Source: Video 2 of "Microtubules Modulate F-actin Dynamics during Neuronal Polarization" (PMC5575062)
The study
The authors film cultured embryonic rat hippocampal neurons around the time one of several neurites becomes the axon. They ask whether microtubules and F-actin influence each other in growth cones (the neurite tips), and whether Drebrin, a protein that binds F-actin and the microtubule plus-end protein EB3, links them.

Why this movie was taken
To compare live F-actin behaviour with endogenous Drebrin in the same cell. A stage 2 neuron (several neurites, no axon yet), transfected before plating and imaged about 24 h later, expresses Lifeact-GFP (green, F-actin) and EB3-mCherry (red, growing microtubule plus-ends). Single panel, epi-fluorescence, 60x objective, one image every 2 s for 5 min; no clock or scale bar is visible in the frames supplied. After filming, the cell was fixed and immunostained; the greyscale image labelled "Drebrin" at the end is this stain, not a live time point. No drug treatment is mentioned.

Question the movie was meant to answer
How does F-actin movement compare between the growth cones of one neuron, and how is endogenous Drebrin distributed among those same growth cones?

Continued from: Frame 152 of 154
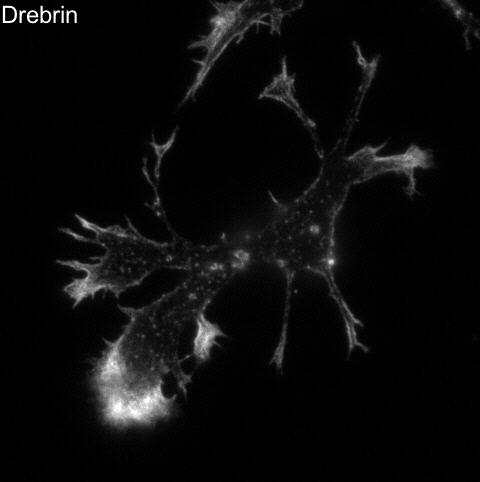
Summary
This unpolarised neuron keeps its neurites nearly fixed while both cytoskeletal polymers keep moving. In the large growth cone, F-actin flows inward from the rim throughout the five minutes at a nearly steady speed, matched by assembly at the edge: its total Lifeact signal stays within about 3%, and some distal filopodia hold their place for four minutes or more. What changes is arrangement: a ridge by about 104 s, a rounder focus by 138 s, spread by 180 s, mesh-rich by 244 s, concentrated toward the fan by 260 s, radial by 288 s and gathered again by 300 s. These shifts are modest, since the brightest zone always holds 16 to 18% of the cone's signal. EB3 comets run outward in the uppermost, shorter upper and beyond-soma neurites and in the fan, about three times as fast as actin flows inward; none can be followed in the thick shaft. The small side cone loses about 40% of its Lifeact signal in the first 100 s. No shaft advances, so this activity is exploratory. After fixation, Drebrin marks every tip, most strongly the large and side cones.

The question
The movie answers partly. Sister cones remodel independently, but the direction of actin movement is shared. Inward flow is clear in the large cone in every interval; a weaker inward bias of similar speed appears in the fan, the neurite beyond the soma and the thin tips, and is faintest in the side cone. The large cone therefore stands out by its amount of F-actin and the clarity of its flow, not by a demonstrated difference in speed. Drebrin (frame 152) is highest in the large and side cones, intermediate in the fan and the tip beyond the soma, and weaker in most thin tips. It broadly ranks with Lifeact across tips, the side cone being the exception, and in the large cone it covers the dense band but not the long filopodia seen live. Without a scale bar speeds are relative, thickness and focus affect both signals, and one fixed image cannot establish cause.

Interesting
1. The large cone's F-actin gathers and spreads (frames 70, 91, 131, 145) while flow and total content stay nearly constant. The rearrangement probably reflects where actin assembles and bundles merge along the rim, with or without local myosin II pulling. The steady flow is measured, the mechanism a guess. Speckle imaging of actin with blebbistatin or Arp2/3 inhibition would test it; in other growth cones myosin II inhibition slows the flow by up to half (PMC3281045).

2. EB3 comets reach tips that do not advance (frames 41, 73, 119, 130), including tips gaining and tips losing actin. Microtubule arrival alone is therefore not enough for growth here. My confidence is high for the arrivals in the uppermost neurite and moderate elsewhere. Faster EB3 imaging under TIRF, with Drebrin followed live, would show whether comets pause where Drebrin is high.

3. The side cone is rich in Drebrin although its Lifeact signal fell during filming. Drebrin might stay on a stable filament pool as dynamic actin is lost, or the cone may have recovered before fixation, since it is broader in the stain; my confidence is low. Phalloidin and a volume marker in the same fixed cell, plus live Drebrin followed through axon choice, would test it.

4. Faint Lifeact spots in the soma and at the fan's base coincide with Drebrin rings and puncta in frame 152. The fan-base spot lasts the whole movie and doubles in brightness before fading back (peak near frame 131). These are probably long-lived actin patches, perhaps podosome-like or endocytic. Adhesion and endocytic markers would test it.

